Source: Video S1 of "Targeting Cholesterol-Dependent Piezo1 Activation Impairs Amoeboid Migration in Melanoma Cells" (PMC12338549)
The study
The authors screen approved drugs for effects on plasma membrane blebs in human A375 melanoma cells (A375-M2 line), then test how one of them, the statin Fluvastatin, affects cell shape and movement in confined spaces.

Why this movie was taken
It is the vehicle (no drug) control for the 2D confinement assay. A cell is held under a PDMS ceiling about 3 µm above the glass, with surfaces coated in 1% BSA so that adhesion is low. One grey channel is shown; the matching figure uses LifeAct-mEmerald, which marks F-actin, so this is probably the marker, but the video caption does not say. Printed labels name a "Leader bleb" (in this paper, a large, stable bleb) and the "Cell body"; the text stays fixed in the frame. Single panel, about 25 distinct frames, clock 0 to 720 sec, about 30 s apart if evenly spaced. No scale bar is visible.

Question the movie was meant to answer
What do the shape, blebs and position of an untreated confined cell do over time?

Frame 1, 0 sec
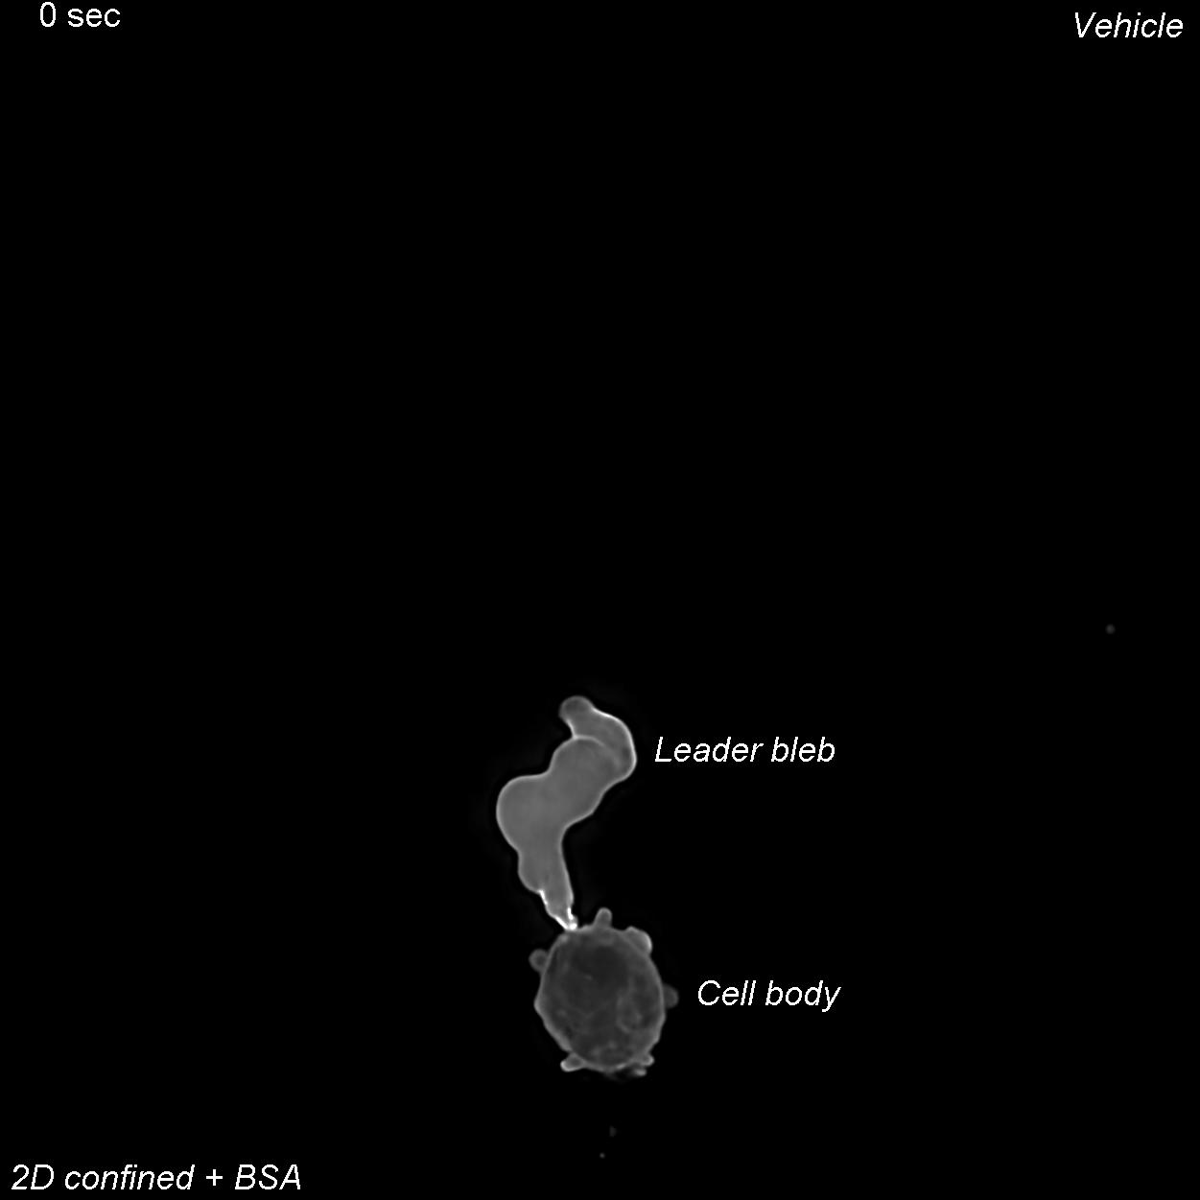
This melanoma cell is squeezed into a gap of about 3 µm with little to adhere to, so it must shape itself mainly by pressure and cortical contraction. In confined cells of this kind, myosin II tightens the actin cortex and pressurises the cytoplasm, and membrane bulges out where it detaches from the cortex. Most blebs rebuild a cortex and retract. A leader bleb persists instead, and in other work its cortical actin flows from the tip toward the neck, where rubbing against the confining surfaces can pull the cell body along. This control asks how an untreated cell shapes itself, and whether it moves.

The cell is already polarised, with one long, lobed leader bleb joined by a narrow neck to a rounded body. If the signal is LifeAct, F-actin is densest at the neck, where actomyosin probably gathers and contracts. The bleb's smooth interior suggests organelle-poor cytosol, while the nucleus and organelles probably make the body dimmer and patchier. A curved line crosses the bleb below its tip, perhaps the old cortex left behind by a newer bulge, though a fold or overlap is possible. Small blebs around the body suggest pressure is high throughout the cell. One frame cannot show flow or movement.

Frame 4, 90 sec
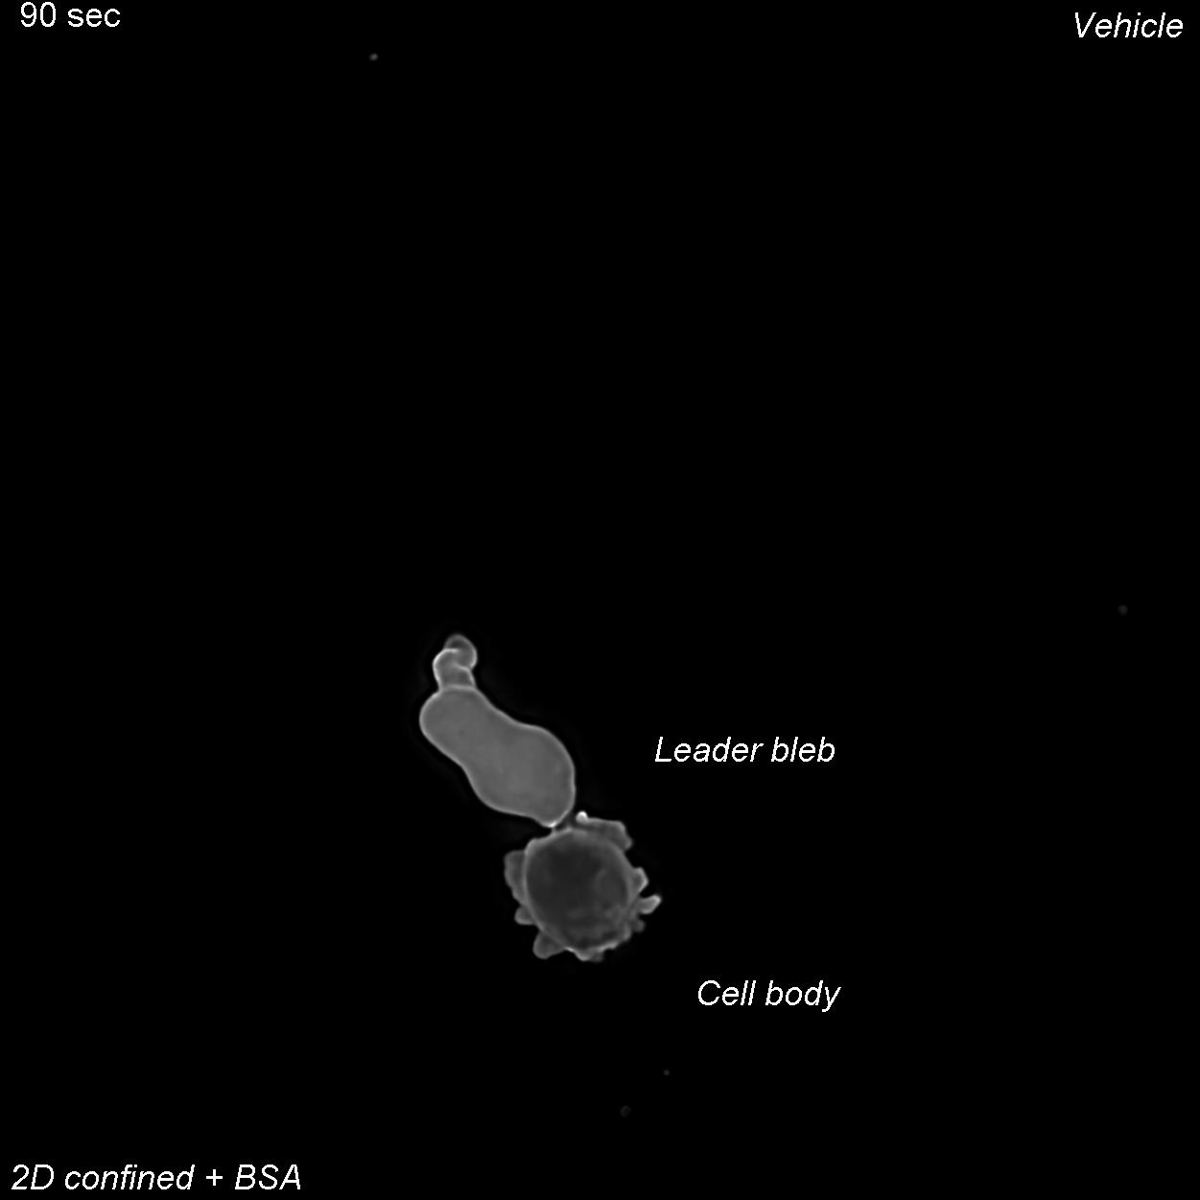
The cell is now moving, drawing its body after a leader bleb that it keeps remodelling. In 90 sec the body advances toward the bleb by roughly three quarters of its own diameter, after allowing for a small shift shared by nearby specks. Retrograde cortical flow could provide the traction, as in other work, but frames 30 sec apart cannot show it.

The bleb first lengthens, then by 60 sec shortens to a compact lobe with a strong rim all round, as expected if cortex had reassembled and contracted (if this is LifeAct). By 90 sec the rim is weaker and a narrow bulge has pushed out from the tip, crossed by curved lines. Dimmer tip membrane beyond such lines, at 30 and 90 sec, supports the earlier old-cortex reading: pressure probably pushes membrane past an actin layer before a new one forms. The body's small blebs change position and shape from frame to frame, while the narrow neck persists.

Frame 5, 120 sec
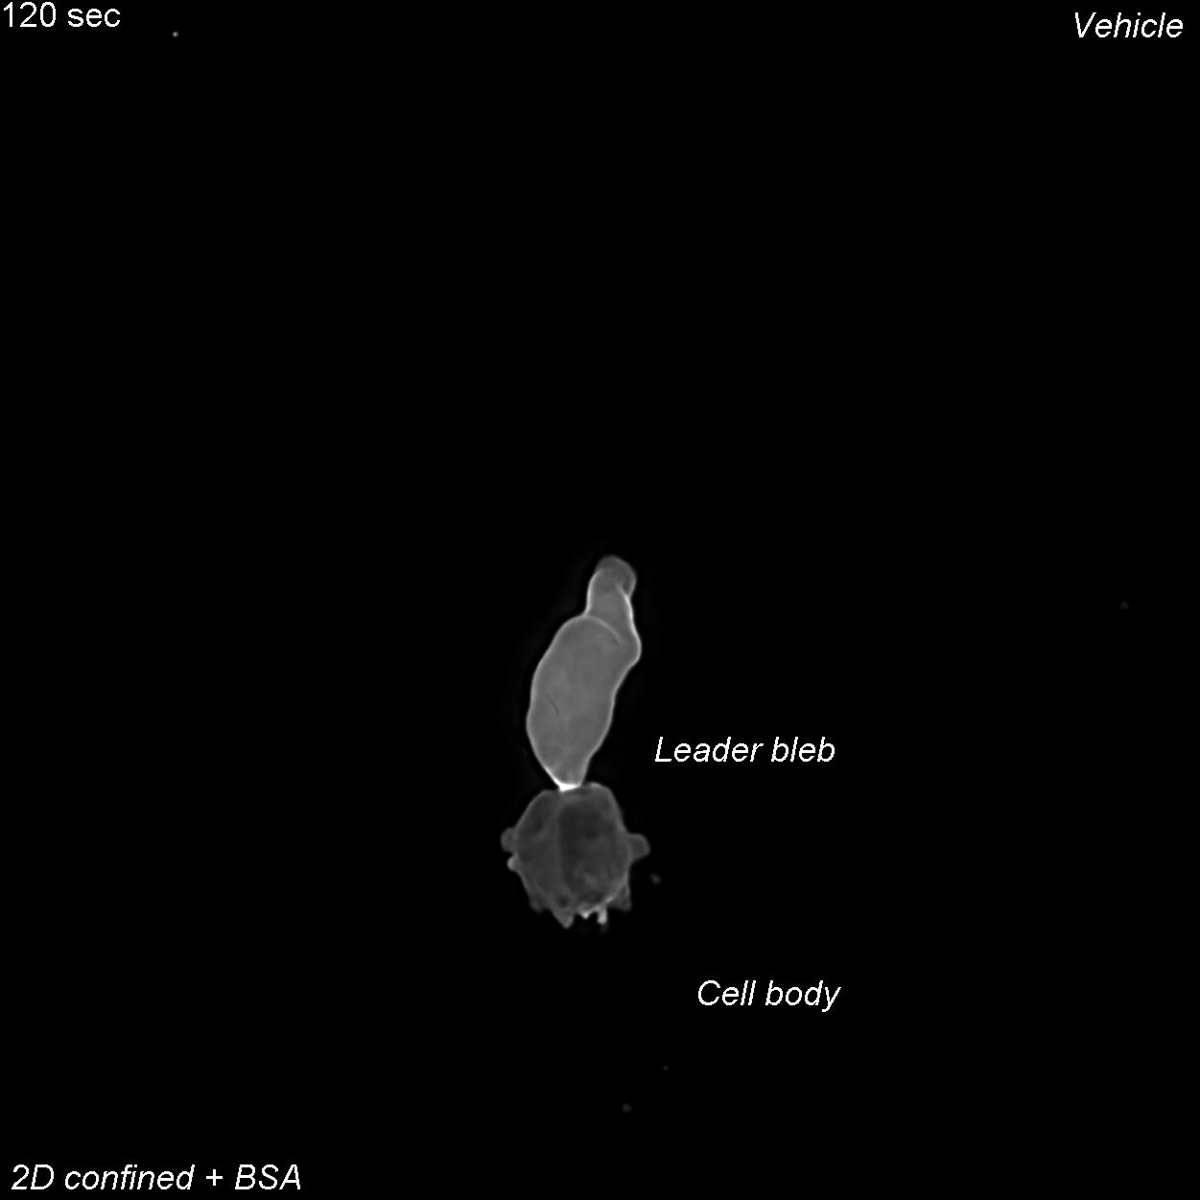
The cell is steering as well as advancing: its leader bleb has swung by roughly 40° about the neck, while the body follows by about a third of its diameter. With BSA limiting adhesion, the bleb is probably held only weakly by the surfaces and can pivot, though uneven growth and contraction along its sides could also redirect it. A 30 sec gap cannot separate these.

The narrow tip bulge has persisted and widened, now running smoothly into one flank of the bleb. Its sides have a distinct rim but its cap stays dimmer, so cortex is probably rebuilding behind membrane that is still pushing forward. The neck is much brighter; if this is LifeAct, F-actin has accumulated there, consistent with cortex converging and contracting, although flow itself remains unseen.

The body's rim is weaker and its outline more angular, with bright small protrusions clustered at the rear. A dim, probably nuclear region now lies to one side behind an internal boundary, suggesting that its contents or cortex have rearranged.

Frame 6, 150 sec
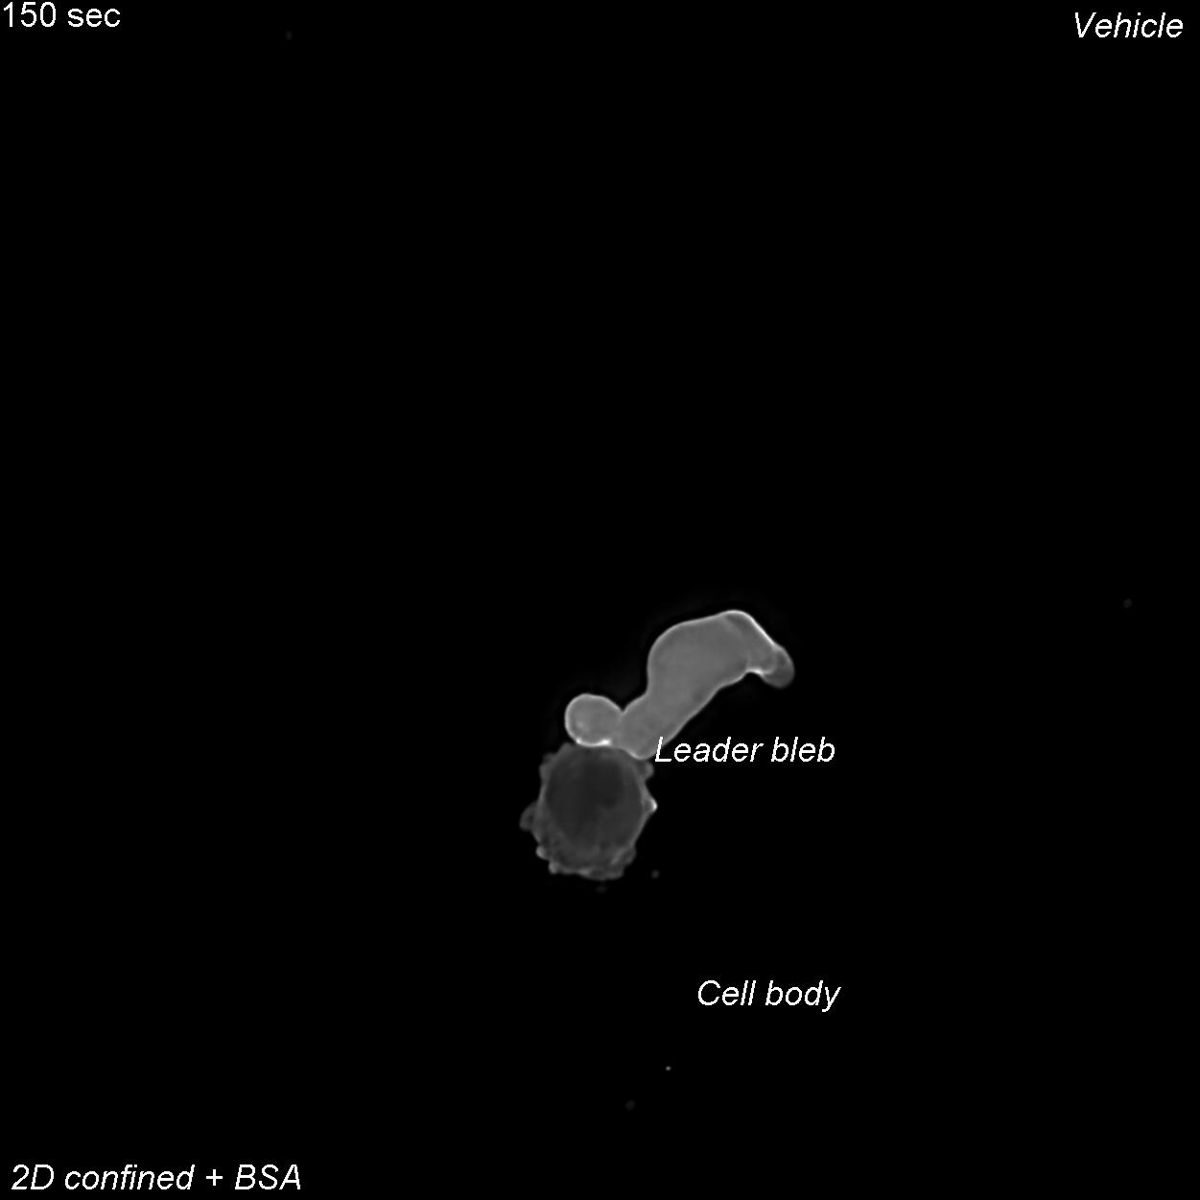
The cell keeps changing course: its body follows by about another third of its diameter while the leader bleb swings sharply sideways and hooks near its tip. Such a large turn in 30 sec again suggests weak hold on the surfaces, with pivoting and uneven cortical contraction both possible.

A round lobe now sits beside the leader bleb's base, against the body. It probably arose as pressurised cytoplasm bulged through weakened cortex at the base, or as constriction divided the old base; the gap hides which. The lobe and bleb appear to share cytoplasm through a narrow waist. If this is LifeAct, the former compact F-actin focus at the neck is now a band mainly beneath the lobe, so the contractile neck has probably rearranged too.

The bleb's cap remains dimmer beyond a curved boundary, fitting continued outgrowth at the tip. In the rounder body, the dim, probably nuclear region is central again, while small blebs crowd the rear.

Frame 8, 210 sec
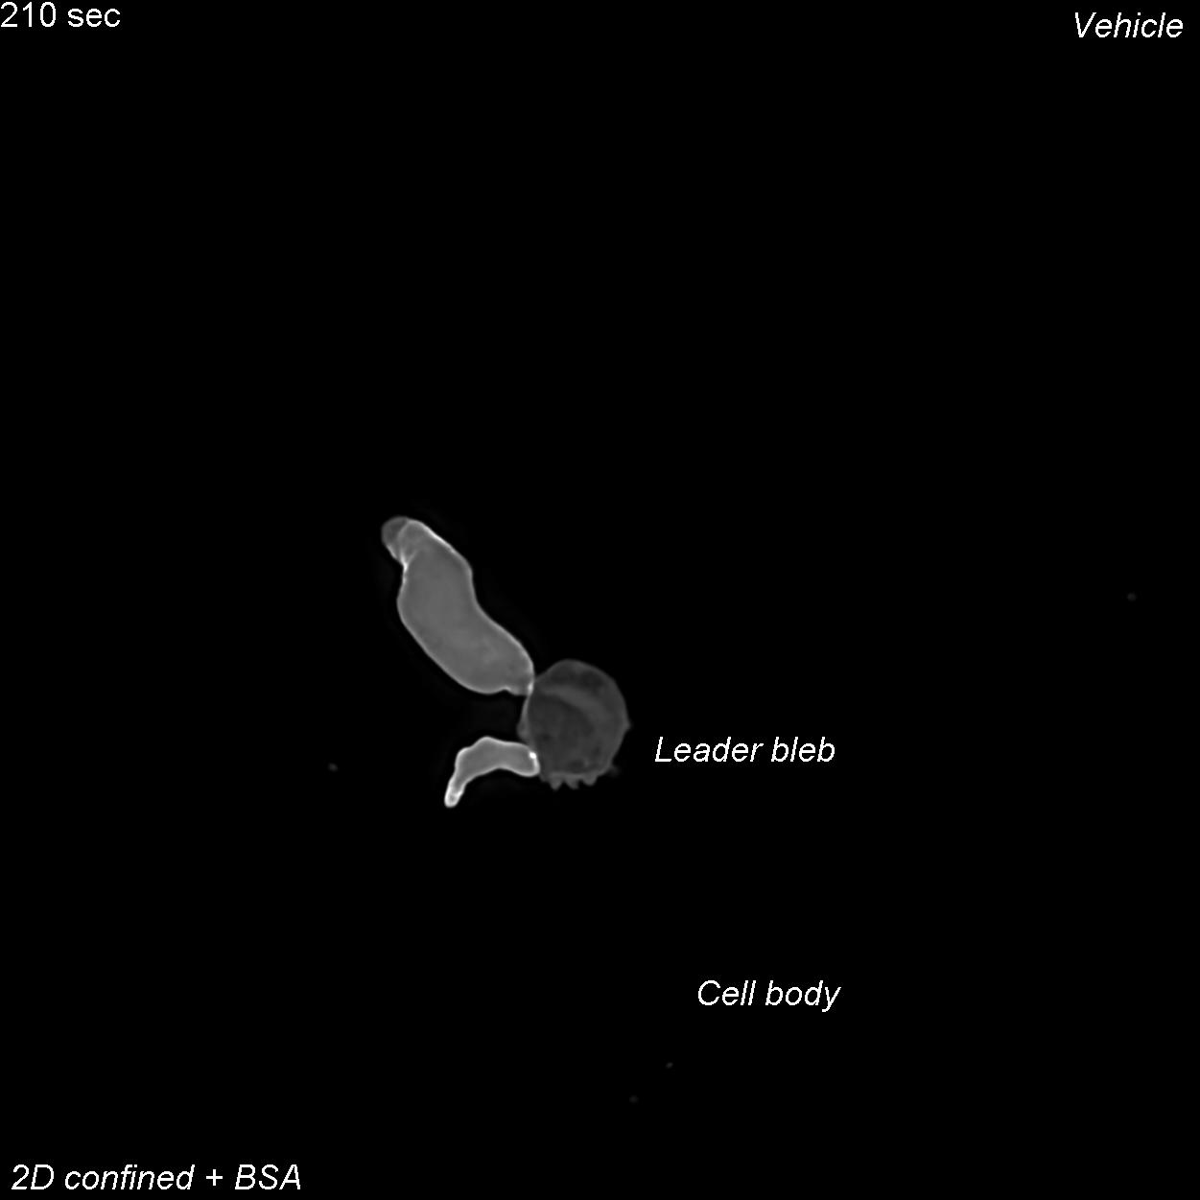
The cell turns its polarity sideways by apparently replacing its leader bleb, a different way of turning from the earlier swings. By 180 sec the old leader has collapsed into a compact lobe against the body, while a chain of bulges with a dim, probably cortex-poor cap extends from the region of the basal lobe. By 210 sec the compact lobe is gone and a single large bleb points about 90° from the old heading. Probably cortical contraction drove cytoplasm from the old leader into the weaker basal lobe, though the gaps hide the transfer.

The new leader already has a continuous rim, a narrow neck and a dim tip cap, so cortex has probably reformed while its tip still expands. A second bleb, perhaps the round one seen beside the body at 180 sec, is thin, bent and bright, as expected of dense, contracting F-actin if this is LifeAct.

The body advances about three quarters of its diameter in 60 sec and becomes smoother, with small blebs now mainly at the rear. Turnover of the leader therefore does not stop migration.

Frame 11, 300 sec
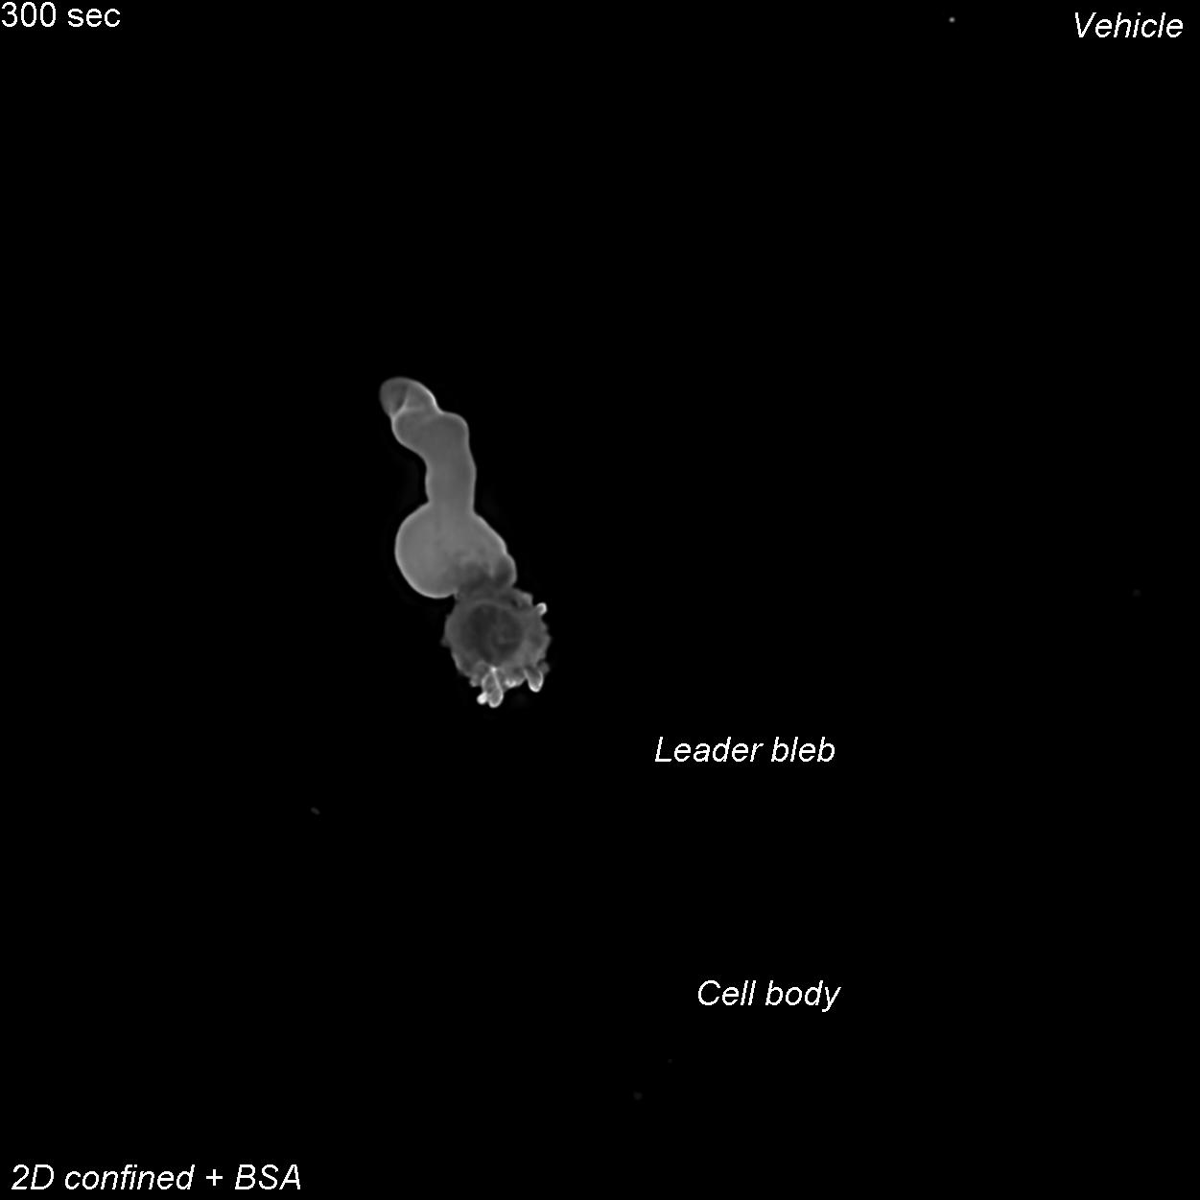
The cell consolidates onto one leader bleb and then begins to pass body contents into it. The competing second bleb shrinks to a small budded cluster by 240 sec and is gone by 270 sec; cortical contraction probably returned its cytosol to the shared pool. The leader stays, bending sharply at 270 sec and partly straightening by 300 sec. Its tip repeatedly forms a dimmer cap beyond curved lines, consistent with further rounds of outgrowth past older cortex.

The body advances by about one diameter in 90 sec, but its steps get shorter. Its smooth outline was temporary: small blebs ring it by 240 sec and are longest at the rear by 270 sec.

By 300 sec the narrow neck has opened, the bleb's base has swollen, and dim, patchy material enters it while the body's area has fallen by about a quarter since 210 sec. A round dim region stays in the body, but it is clearly smaller than the dark area that nearly filled the body at 240 sec. Organelle-rich cytoplasm, part of the nucleus, or both are probably squeezing forward through a relaxed neck, although overlap could mimic this. In earlier work leader blebs generally excluded the nucleus and most organelles [PMC4522647], so this would be an unusual transfer.

